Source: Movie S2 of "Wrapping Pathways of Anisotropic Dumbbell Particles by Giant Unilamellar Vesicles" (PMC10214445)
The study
The authors use a cell-free model of the first step of passive endocytosis. Giant unilamellar vesicles (GUVs, mostly DOPC lipid) carry mobile biotin; polystyrene dumbbells, each made of two joined spheres about 0.98 µm across (about 1.96 µm long), carry fixed NeutrAvidin that binds biotin. They ask how particle shape, starting orientation and membrane tension affect how the membrane interacts with the particle.

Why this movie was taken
It is one of two example recordings of a single dumbbell brought to a GUV with optical tweezers; the printed "Trap ON" label refers to the tweezers. Magenta is the vesicle membrane (rhodamine lipid); green is the particles (BODIPY dye). It is a single-plane, two-channel confocal view, recorded at 59 frames per second and shown in real time. The focal height could be adjusted during recording. Only 5–10% of particles are dimers, so other green objects may not be dumbbells. No clock is printed. Scale bar 4 µm.

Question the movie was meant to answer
After contact with the vesicle, how do the dumbbell's position and orientation relative to the membrane change, if at all, and what arrangement is seen at the end?

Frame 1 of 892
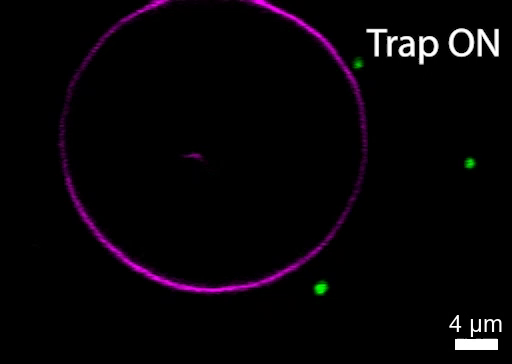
The vesicle and particles reproduce, without cytoskeleton, coat proteins or ATP, the physical core of passive uptake: adhesion pulling a membrane around a particle. NeutrAvidin fixed on the polystyrene binds biotin-lipids that diffuse within the fluid DOPC bilayer, so a contact can spread as more lipids arrive and bind. Each bond gained pays toward the cost of bending the bilayer and drawing area in against tension. A dumbbell makes that balance depend on orientation, because its two lobes and concave waist demand different curvatures; the experiment asks whether contact makes it tilt, lie flat or become engulfed.

For now the system looks unwrapped. The vesicle, roughly 28 µm across, keeps a smooth, round contour with no visible inward bud or bump, though one frame cannot reveal its tension. The brighter top and bottom probably reflect rhodamine's orientation to polarised light, not lipid patches. A small membrane fragment sits in the lumen. One particle lies just outside the bilayer, too close to tell whether it is bound; the largest and brightest is about 2 µm clear of it, and a third is far away. The trap is on, and the large particle is probably the dumbbell, but its two lobes are not resolved, so its orientation is unknown.

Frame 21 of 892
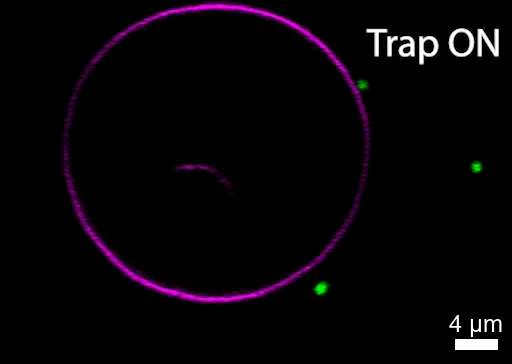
The vesicle and the bright particle are closing on each other, but they have not yet touched. In about a third of a second the vesicle shifts almost 1 µm, nearly straight toward the particle, and the gap falls to roughly 1.5 µm. The bright particle barely moves, as expected if the tweezers hold it while the stage or flow carries the vesicle. Its NeutrAvidin still cannot reach the biotin-lipids.

The vesicle's outline flattens and bulges from moment to moment by only around 0.1 µm. These are probably thermal undulations, which would mean the bilayer has some, but not much, slack area to give to wrapping, although movement during scanning could distort the contour too. The structure in the lumen bends into an arc about 6 µm long, so it is a flexible membrane, perhaps a tubule, drifting through the focal plane rather than a small fragment.

The particle beside the vesicle moves about 0.4 µm farther from the bilayer, opening a dark gap, then returns and ends about 1 µm farther along it. That excursion fits free diffusion beside the membrane better than attachment to mobile lipids; no wrapping shows.

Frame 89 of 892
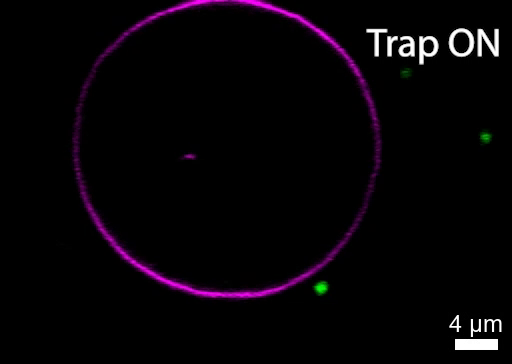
The trapped particle and vesicle stop closing almost as soon as this interval begins: the gap falls from about 1.5 to 1 µm within roughly 0.15 s, then stays near 1 µm for about a second. The vesicle's shift of about 1 µm runs mostly parallel to its own surface at the particle, so the bilayer glides past without touching or curving. Both loose particles drift in broadly the same direction, while the bright one stays put. The tweezers therefore hold it as the surroundings move past. Its compact outline would fit a dumbbell seen end-on, since optical traps generally align elongated particles with the beam, but this plane cannot confirm that.

The small particle formerly beside the membrane is now about 3.5 µm away, with no visible tether. It probably passed close without forming lasting biotin–NeutrAvidin bonds.

The lumenal membrane shrinks to a short streak, reappears as an S-curve, then shortens again. This fits a floppy tubule bending in and out of focus, possibly spare membrane if still connected to the vesicle.

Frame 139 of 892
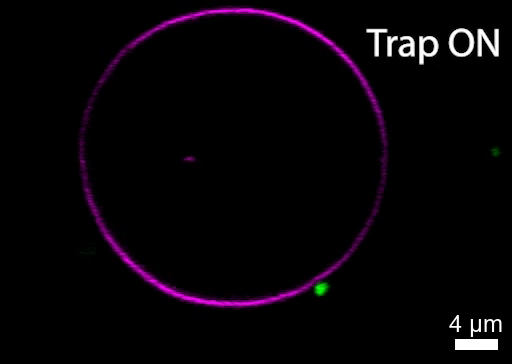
The particle and bilayer have now come within apparent contact, so NeutrAvidin can probably reach the biotin-lipids for the first time. The last gap of just under 1 µm does not close evenly: the vesicle lingers, then advances about 0.6 µm within roughly 0.15 s. The distant free particle shifts the same way at about that time while the bright one stays put, so stage or flow movement still brings them together, rather than adhesion pulling from a distance.

At the contact the membrane keeps its smooth outward curve, with no dent, rim or cup, so wrapping has not visibly begun. Contact at this resolution does not prove binding either; bonds could be few, and only staying attached as the vesicle moves or once the trap is released would test that.

The particle looks slightly elongated on touching, perhaps the start of a tilt, but the change is too small to separate from frame-to-frame flicker. The lumenal tubule keeps bending through focus.

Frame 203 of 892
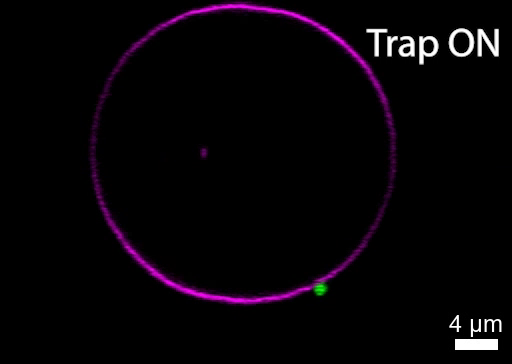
The particle stays against the bilayer for about a second, but adhesion has not visibly grown into wrapping. The vesicle shifts nearly 1 µm, mostly parallel to its own surface at the contact, while the trapped particle barely moves, so the contact ends about 1 µm farther along the membrane. A fluid bilayer permits this: biotin-lipids held by NeutrAvidin can slide through it. Mere touching would look the same, because the motion hardly pulls the surfaces apart, so lasting contact only modestly favours binding.

The membrane presses close enough to overlap the particle's edge and looks slightly flattened beside it at the end, but similar flattening appears elsewhere on the vesicle. No cup or neck forms. The particle again looks compact and round, so the possible tilt at first touch did not persist. If this is the dumbbell, the trap probably still holds its long axis along the beam, opposing any reorientation by adhesion.

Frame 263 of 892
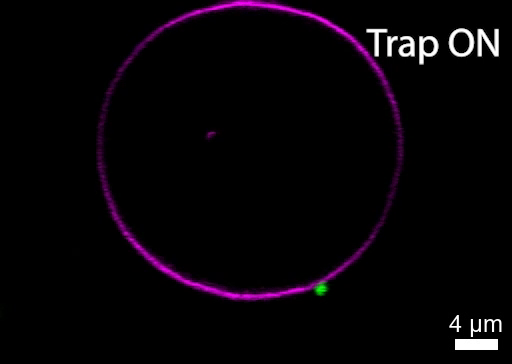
Contact between the bilayer and the particle has now lasted about two seconds, and still no wrapping is visible. Any biotin–NeutrAvidin bonds formed have either not spread far enough to pay for bending a membrane around a micron-sized lobe, or the trap and membrane tension are holding the system back.

The vesicle moves another 0.7 µm or so, mostly in the second half of this interval and again nearly parallel to its surface at the contact. The particle barely shifts, so the membrane slides past it without a visible drag dent or tether. Mobile lipid bonds and simple touching therefore remain indistinguishable.

The membrane beside the particle is rather straight at the end, but equally straight stretches come and go on the far side of the vesicle, which favours undulation over an adhesion patch. The particle stays compact, with no sustained tilt, consistent with the trap still fixing its orientation.

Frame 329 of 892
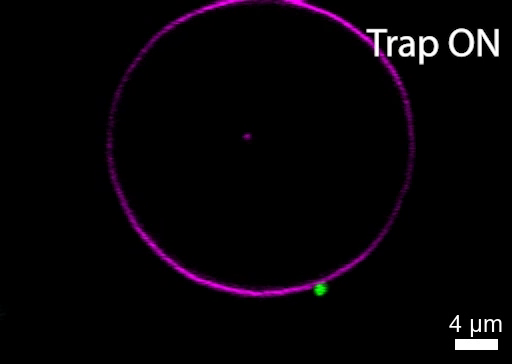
The particle and bilayer stay together for a third second of contact, but adhesion still produces no visible wrapping. The vesicle drifts a further 1.1 µm or so, mostly in the later part of the interval and parallel to its surface at the contact, while the trapped particle hardly moves. The membrane beside it keeps its outward curve, without a cup, neck or drag-induced tether. Fresh bilayer therefore keeps passing the particle, which fits either mobile biotin-lipid bonds or simple touching.

The particle's outline is just over 1 µm across, closer to one lobe's diameter than to the dumbbell's full length. That supports a dumbbell held end-on along the trapping beam, although a single sphere would look the same. Its centre stays about half a micrometre outside the bilayer, one lobe radius, as expected if the surfaces merely meet.

The lumenal membrane's visible section moves about 3 µm, well beyond the vesicle's own shift, briefly lengthening into a streak. It is thus not rigidly carried along; a bending tubule crossing focus at different points would explain this.

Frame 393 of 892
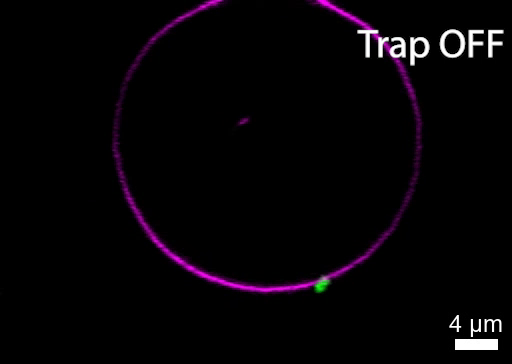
Adhesion now seems to be holding the particle: the tweezers switch off early in this interval, yet about 0.9 s later the particle is still against the bilayer. A free micron-sized bead would typically diffuse several tenths of a micrometre or more in that time. The membrane at the contact also recedes slightly and the particle follows, so biotin–NeutrAvidin bonds are now more likely than simple touching, though a second is too short to be conclusive.

Released from the beam, the particle becomes restless. Its outline grows irregular, dims sharply for a moment, then brightens and ends oblong, about 1.5 µm long and oblique to the membrane. A dumbbell rocking or tilting around a small adhesive contact would explain this, but movement through focus during scanning could contribute, so no settled orientation can be claimed.

The inner end overlaps the bilayer's rhodamine signal, perhaps the start of local wrapping, but the vesicle contour shows no cup or neck.

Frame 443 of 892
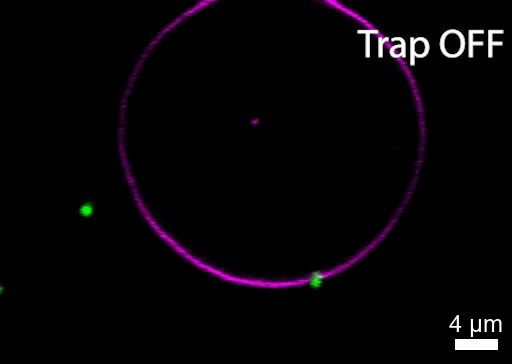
Wrapping now appears to begin: the dumbbell turns out of its end-on pose and one lobe sinks into the bilayer. From about the middle of the interval a second lobe emerges beside the first. Its centre moves from about half a micrometre outside the membrane to the membrane line itself, and its edge reaches about half a micrometre into the lumen, where rhodamine goes with it. The other lobe stays outside and shows almost only BODIPY. A rigid sphere cannot sit across the bilayer contour like this unless the membrane bends around it, so biotin-lipids are probably recruiting onto the inner lobe, although no cup or neck is resolved and optical overlap adds to the signal.

The axis first lies closer to the membrane surface, then steepens to about 45° by the end, so tilt and wrapping advance together. In related experiments rods that dock side-on also rotate toward perpendicular as they are wrapped [PMC11025115].

With the trap off, the dumbbell follows as the vesicle recedes, which supports biotin–NeutrAvidin adhesion over touching. It also slides about 0.8 µm along the fluid bilayer. Other particles enter focus several micrometres away, unbound.

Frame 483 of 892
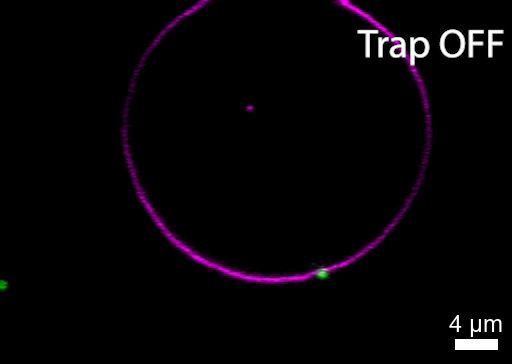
The dumbbell keeps one lobe in the bilayer and pivots strongly about it. For the first third of a second two lobes show clearly: the lumenal one carries rhodamine as well as BODIPY and the outer one mainly BODIPY, with the lumenal edge about 0.6 µm inside the membrane line. The axis swings from leaning to one side of the membrane normal to leaning to the other, which a shallow wrap around one lobe would permit.

The inner lobe then dims, the whole particle nearly vanishes, and it returns compact. Since the vesicle's outline keeps its width, tilting out of the focal plane is a natural explanation, but a small change of focus would look similar on the steep side walls. The compact outline therefore says little about wrapping depth.

The vesicle shifts roughly 0.6 µm and the untrapped dumbbell follows to within a few tenths of a micrometre, as an adhered particle should, while an unbound particle nearby moves differently and drops out of focus. No neck is resolved and the orientation remains unsettled. A faint particle signal also comes and goes inside the vesicle near the side wall.

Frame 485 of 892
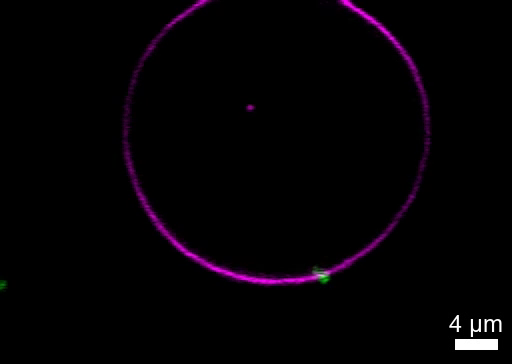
The dumbbell remains across the bilayer, and over only about 0.03 s no new stage of wrapping can be established. Its outline switches from compact back to oblong, roughly 1.5–2 µm long and oblique, with a dim lobe on the lumenal side, a brighter lobe outside and the rhodamine signal crossing between them. That is the arrangement expected of a dumbbell with one lobe pushed inward and at least partly covered by bilayer.

So quick a change of outline is too fast for wrapping and unwrapping; rocking through the focal plane, or scanning while the dumbbell moves, explains it better.

The vesicle itself does not measurably move or change size. The "Trap OFF" label disappears, but nothing shows the trap coming back on.

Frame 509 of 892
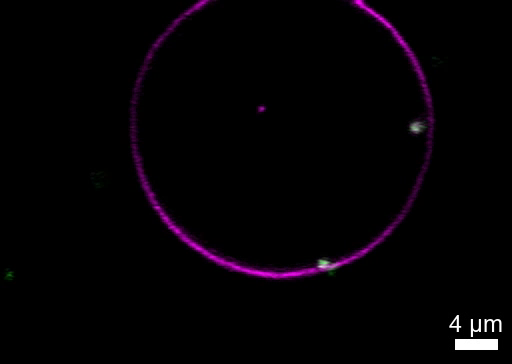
Wrapping deepens around one lobe of the dumbbell while the other stays bare. For most of this 0.4 s two lobes are clearly separate: the lumenal one carries rhodamine nearly as strongly as BODIPY, while the outer one shows mainly BODIPY. That contrast within one particle argues against dye bleed-through and makes optical overlap unlikely. The lumenal lobe's centre now lies about 0.4 µm inside the membrane line and its far edge about 0.85 µm, clearly deeper than when it first entered, so more biotin-lipids have probably bound over it. The outer lobe then dims as the inner one brightens, but tilting out of focus could do that, so full engulfment is not shown. The axis still leans roughly 30–60° from the membrane normal, and the dumbbell follows the vesicle's shift of about 0.6 µm.

A second particle brightens into view inside the vesicle, about 1 µm from its side wall, also carrying rhodamine. It is probably already membrane-wrapped and moving into focus, since it never crosses the bilayer here; any neck tethering it is unresolved.

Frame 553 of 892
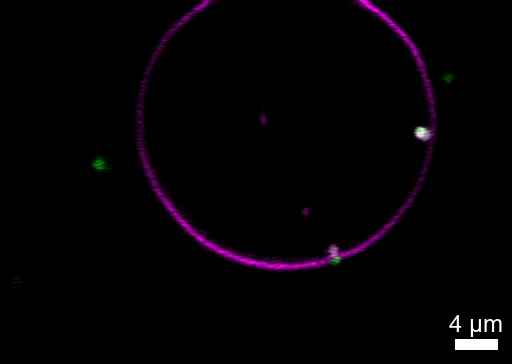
The first lobe goes on sinking into the vesicle and the dumbbell turns toward upright, while its outer lobe stays bare. Before fading, the wrapped lobe's centre lies about 0.45 µm inside the membrane line and the axis leans about 50° from the membrane normal. When the dumbbell returns, that centre is about 0.75 µm inside and the axis within about 25° of the normal, so part of the advance happened out of view. Its lumenal lobe carries rhodamine and its outer lobe mainly BODIPY, with centres about 1 µm apart, as expected for two joined spheres seen side-on. The outer lobe's earlier dimming was therefore not engulfment.

The dumbbell is lost for about a quarter of a second, and the wrapped particle by the side wall nearly vanishes with it while a free particle outside comes into view. A brief change of focal plane explains this better than detachment. With the first lobe covered, the bilayer would next have to bend around the concave waist.

The side-wall particle also returns with rhodamine and now touches the bilayer's inner face, consistent with tethering. A second rhodamine spot without BODIPY appears in the lumen, perhaps the floppy tubule crossing the plane twice.

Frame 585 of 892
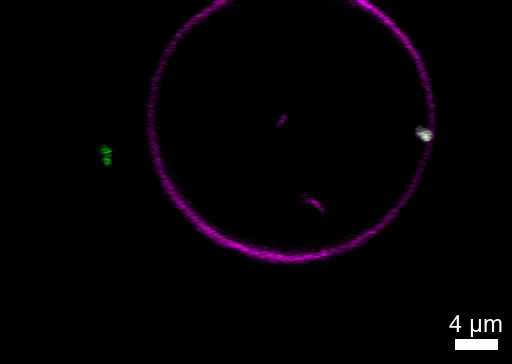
The dumbbell keeps one lobe wrapped and one bare for the first third of a second or so, then drops out of view. Until then its lumenal lobe carries rhodamine and its outer lobe mainly BODIPY, so the half-wrapped state is at least briefly stable and the membrane does not visibly advance past the waist. The vesicle's outline then narrows by about 1 µm and broadens, while no bare particle drifts away. A focal plane leaving the vesicle's widest section explains this better than detachment or engulfment.

A free particle outside resolves into two touching lobes and turns as it diffuses. It is probably an unbound dumbbell, and neither lobe carries rhodamine, a useful control supporting real lipid coverage on the wrapped lobe. The side-wall particle also looks two-lobed at times, with rhodamine over both parts: probably a fully wrapped dumbbell still tethered to the bilayer, although no neck is resolved.

One lumenal rhodamine spot lengthens into a 2 µm streak, as expected for a tubule entering focus.

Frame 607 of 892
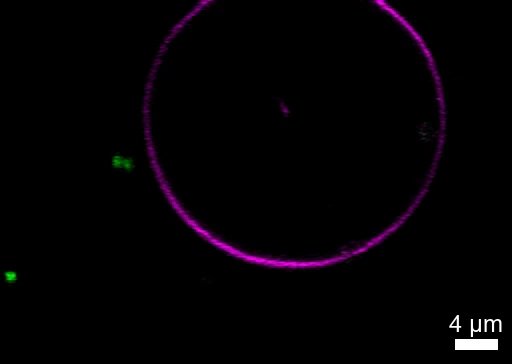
The dumbbell is probably still attached to the bilayer, coming back into focus rather than entering a new state. The vesicle's outline broadens by more than 1 µm in under 0.4 s, as a focal plane returning toward its widest section would produce. Midway, a faint, rough patch with little BODIPY signal appears across the membrane line near its lower edge and persists. This is plausibly the dumbbell, but too dim to show which lobe is covered.

The side-wall particle again shows two lobes, both carrying rhodamine, which supports a fully wrapped dumbbell. It then fades almost completely. The gap of about 1.5 µm between it and the wall need not mean release: it barely moves while the wall's outline shifts outward with focus.

The unbound dumbbell outside tumbles until it points roughly toward the vesicle and drifts nearer, but stops well short of contact and stays free of rhodamine. In the lumen, one streak lengthens, then fades, as a tubule crossing focus would.

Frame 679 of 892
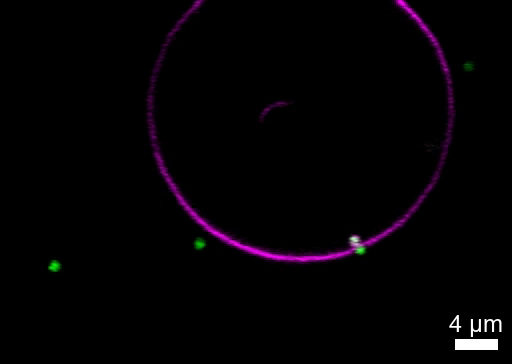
The dumbbell settles into a deep, upright, half-wrapped arrangement: the lobe in the lumen is coated with membrane, and the outer lobe remains largely bare. It is back in view within about 0.2 s, where the faint patch lay, so it had indeed stayed attached. For the next second its lobe centres stay roughly 1 µm apart and its axis within about 10° of the membrane normal, with little of the earlier rocking.

The inner lobe now sits with its centre almost 0.9 µm inside the membrane line, slightly deeper than before the dumbbell was lost. The line crosses the inward face of the outer lobe rather than the exact waist, as it would if the bilayer flares out from the waist toward the vesicle or has just spread onto the second lobe. The outer lobe pales at times but ends mainly BODIPY, so coverage does not advance further. Covering the concave waist, or drawing more area against tension, probably costs more than new biotin–NeutrAvidin bonds return.

The dumbbell follows the vesicle's shift of about 0.9 µm while wandering up to about 1 µm along the fluid bilayer. A free particle drifts to within about 2 µm of the vesicle without rhodamine or contact. The side-wall particle is too faint to judge its tethering.

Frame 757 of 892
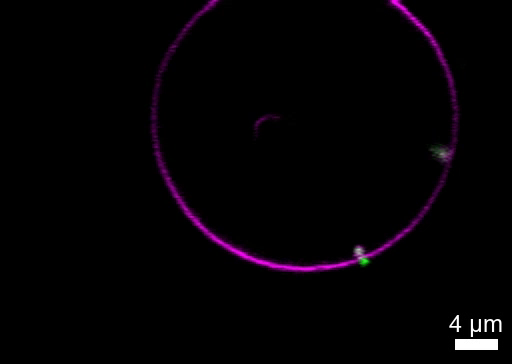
The half-wrapped dumbbell holds its arrangement for another 1.3 s, so wrapping looks arrested rather than slowly advancing. The lumenal lobe carries rhodamine throughout, while the outer lobe pales briefly midway but ends showing almost only BODIPY. Their centres stay about 1 µm apart and the axis stays within roughly 10–15° of the membrane normal. Far from sinking in, the dumbbell ends about 0.1 µm farther out than a second before, bringing the membrane line closer to the waist. The vesicle shifts by nearly 1 µm and the dumbbell follows, wandering up to about 1 µm along the bilayer and back. With the first lobe covered, further biotin–NeutrAvidin binding probably cannot pay for bending around the waist or for drawing in more area; the frames do not separate these costs.

The particle at the side wall brightens, fades and brightens again, each time with rhodamine and ending against the bilayer's inner face. Staying beside the wall as the vesicle moves supports tethering over release, though no neck is resolved. A free particle comes within about half a micrometre of the bilayer, then fades from view without gaining rhodamine.

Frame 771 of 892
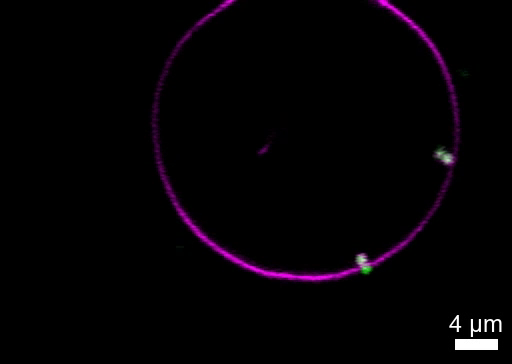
The dumbbell stays half-wrapped for another 0.24 s. Its lumenal lobe carries rhodamine and its outer lobe almost only BODIPY, on a steep axis across the bilayer. The vesicle shifts by about 0.9 µm and the dumbbell moves about as far, so it remains anchored.

The side-wall particle now shows two clear lobes through most of this interval, both coated with rhodamine and the nearer one against the bilayer's inner face. That strengthens the reading of a fully wrapped dumbbell, and its changing tilt suggests it pivots near the wall, perhaps on an unresolved neck.

Two outcomes therefore coexist on one vesicle. Both dumbbells now share essentially the same membrane tension, so present tension alone cannot explain the difference. Starting orientation, NeutrAvidin coverage or the tension when the other was wrapped could have decided whether the membrane passed the waist, but its wrapping was not recorded.

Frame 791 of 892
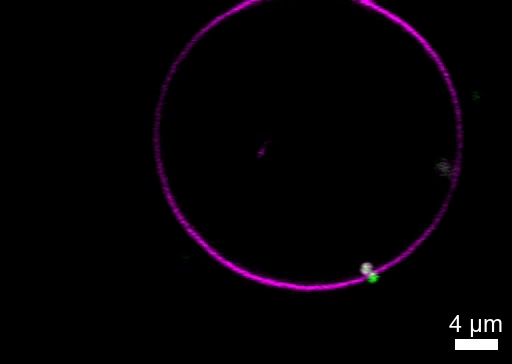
The dumbbell holds its half-wrapped state for another third of a second, with one lobe coated in rhodamine-bearing membrane inside the vesicle and the other showing almost only BODIPY outside. The outer lobe pales briefly but recovers, so coverage does not advance. The lobe centres stay about 1 µm apart and the axis stays within roughly 10° of the local membrane normal. Since the vesicle shifts by nearly 1 µm and the dumbbell moves with it, the wrapped lobe remains a firm anchor, and the bilayer still sits near the waist.

The side-wall dumbbell fades to a faint blur in which its lobes are no longer distinct, while the half-wrapped one stays sharp. It may have pivoted or slid along the fluid wall out of the plane, or the focus may have shifted slightly between objects at different heights. The vesicle's steady width cannot tell these apart, because its steep side walls hide small focus changes. The side-wall dumbbell still moves about as far as the vesicle and remains beside the wall, which fits tethering, though no neck is resolved.

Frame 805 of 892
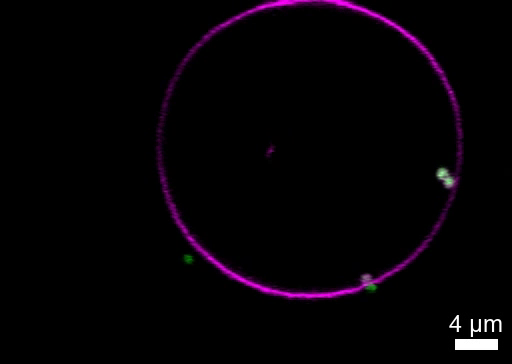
The dumbbell remains half-wrapped and anchored through this 0.24 s: its lumenal lobe keeps rhodamine while the outer lobe stays bare, and it follows the vesicle's shift of roughly 0.8 µm. Both lobes lose BODIPY brightness, making rhodamine more prominent on the inner one. That is unlikely to be new wrapping, because the outer lobe gains no rhodamine; the focal plane has probably moved off the lobes' centres, sampling less bead core relative to its membrane coat.

As this dumbbell dims, the side-wall dumbbell sharpens into two rhodamine-coated lobes about 1 µm apart, and a free particle outside the vesicle brightens. These opposite changes suggest a small focus shift between objects at different heights. Once sharp, the side-wall dumbbell still swings by some 20–30° while its nearer lobe stays beside the bilayer, which supports a fully wrapped particle pivoting on a flexible, unresolved neck.

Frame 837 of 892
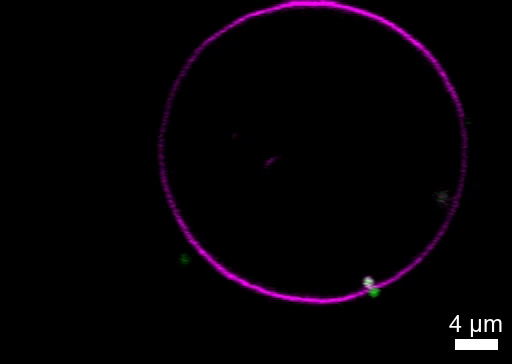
The dumbbell is still arrested half-wrapped, and both lobes regain BODIPY signal within about half a second. The lumenal lobe still carries rhodamine, while the outer one shows almost only BODIPY. This reversal supports the earlier dimming being a loss of focus rather than membrane advancing past the waist. The lobe centres remain about 1 µm apart on a steep axis, and the dumbbell broadly follows the vesicle's shift of roughly half a micrometre.

The side-wall dumbbell is less fixed in place. Its wall-side lobe dims first while the lumenal lobe stays bright, so it probably tilts out of the plane; then the whole particle fades to a blur. It also ends more than 1 µm farther along the wall relative to the vesicle, as a neck sliding in the fluid bilayer would allow. Focus may contribute, but one lobe dimming before the other points to its own motion too. Its neck remains unresolved, and the free particle outside gains no rhodamine.

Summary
The vesicle and dumbbell reproduce passive uptake by adhesion alone: NeutrAvidin on the particle binds mobile biotin-lipids, and each bond helps pay for bending the bilayer and drawing in area against tension. The trapped particle and vesicle come into apparent contact at about 2.4 s. For the next 3 s or so the bilayer slides past the particle with no visible wrapping.

After the trap turns off, at about 5.7 s, the particle stays attached and rocks. From about 7 s it turns and one lobe starts to sink into the bilayer, taking rhodamine with it, while the other stays outside. The sinking lobe's centre goes from half a micrometre outside the membrane line to about 0.1 µm inside it by 7.7 s, 0.4 µm by 8.4 s and 0.75 µm by 9.3 s. One lobe is thus engulfed over two to three seconds, partly out of view during losses of focus between about 8.9 and 10.4 s.

From about 10.5 s to the end at 15.1 s the dumbbell stands upright across the bilayer, reaching almost 0.9 µm inside and then easing outward by about 0.2 µm. Wrapping has probably stalled because covering the concave waist or drawing in more area costs more than further binding returns. Meanwhile, a second, apparently fully wrapped dumbbell lingers beside the vesicle's side wall.

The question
The dumbbell moves from touching the outside of the bilayer to straddling it, with its long axis within about 10° of perpendicular, one lobe wrapped inside and the other largely bare outside. Its compact outline while trapped (frame 263) suggests it began end-on to the viewer; because it touched the vesicle's side, its axis would then have lain along the membrane, implying a tilt of up to about 90°. Tilting and sinking go together: the axis stands about 70° from the membrane normal when the second lobe first appears, 30–60° in the next second or so with swings to either side, and under 10° once settled.

The movie answers clearly for the final arrangement (frames 679, 837 and 891), and shows the path in stages (frames 429, 441, 497 and 549). The starting orientation is inferred, and flicker through focus hides parts of the turn. A few seconds of stability cannot exclude slower engulfment: in the study's companion recording a dumbbell also passes through a one-lobe stage but ends with both lobes coated.

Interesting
1. Visible wrapping appeared only after release, a little over a second later, despite about 3 s of trapped contact. The trap may have opposed tilting or inward movement, or binding may simply have needed time. Confidence is low from one event; varying trap power and release time would separate these.

2. The dumbbell at the side wall carries rhodamine on both lobes, so full and half wrapping probably coexist on one vesicle at a shared present tension. Confidence is moderate for its coat but low for a connecting neck. The companion vesicle, whose dumbbell ended fully wrapped, undulates more strongly for its size, which hints at lower tension there, but tension alone cannot explain the two outcomes here. Uneven NeutrAvidin coating is one candidate: later work attributes the rotation of such dumbbells to it [PMC11025115]. Three-dimensional imaging and photobleaching the coat would test continuity, and measuring NeutrAvidin per lobe would address why the outcomes differ.

3. The lumenal membrane bends and changes visible length, as a floppy tubule crossing focus would. If connected to the vesicle, it could store spare area for wrapping. Confidence is moderate for a tubule, low for a reservoir. Volume imaging, photobleaching and micropipette-controlled tension could test whether it shortens as particles are wrapped.

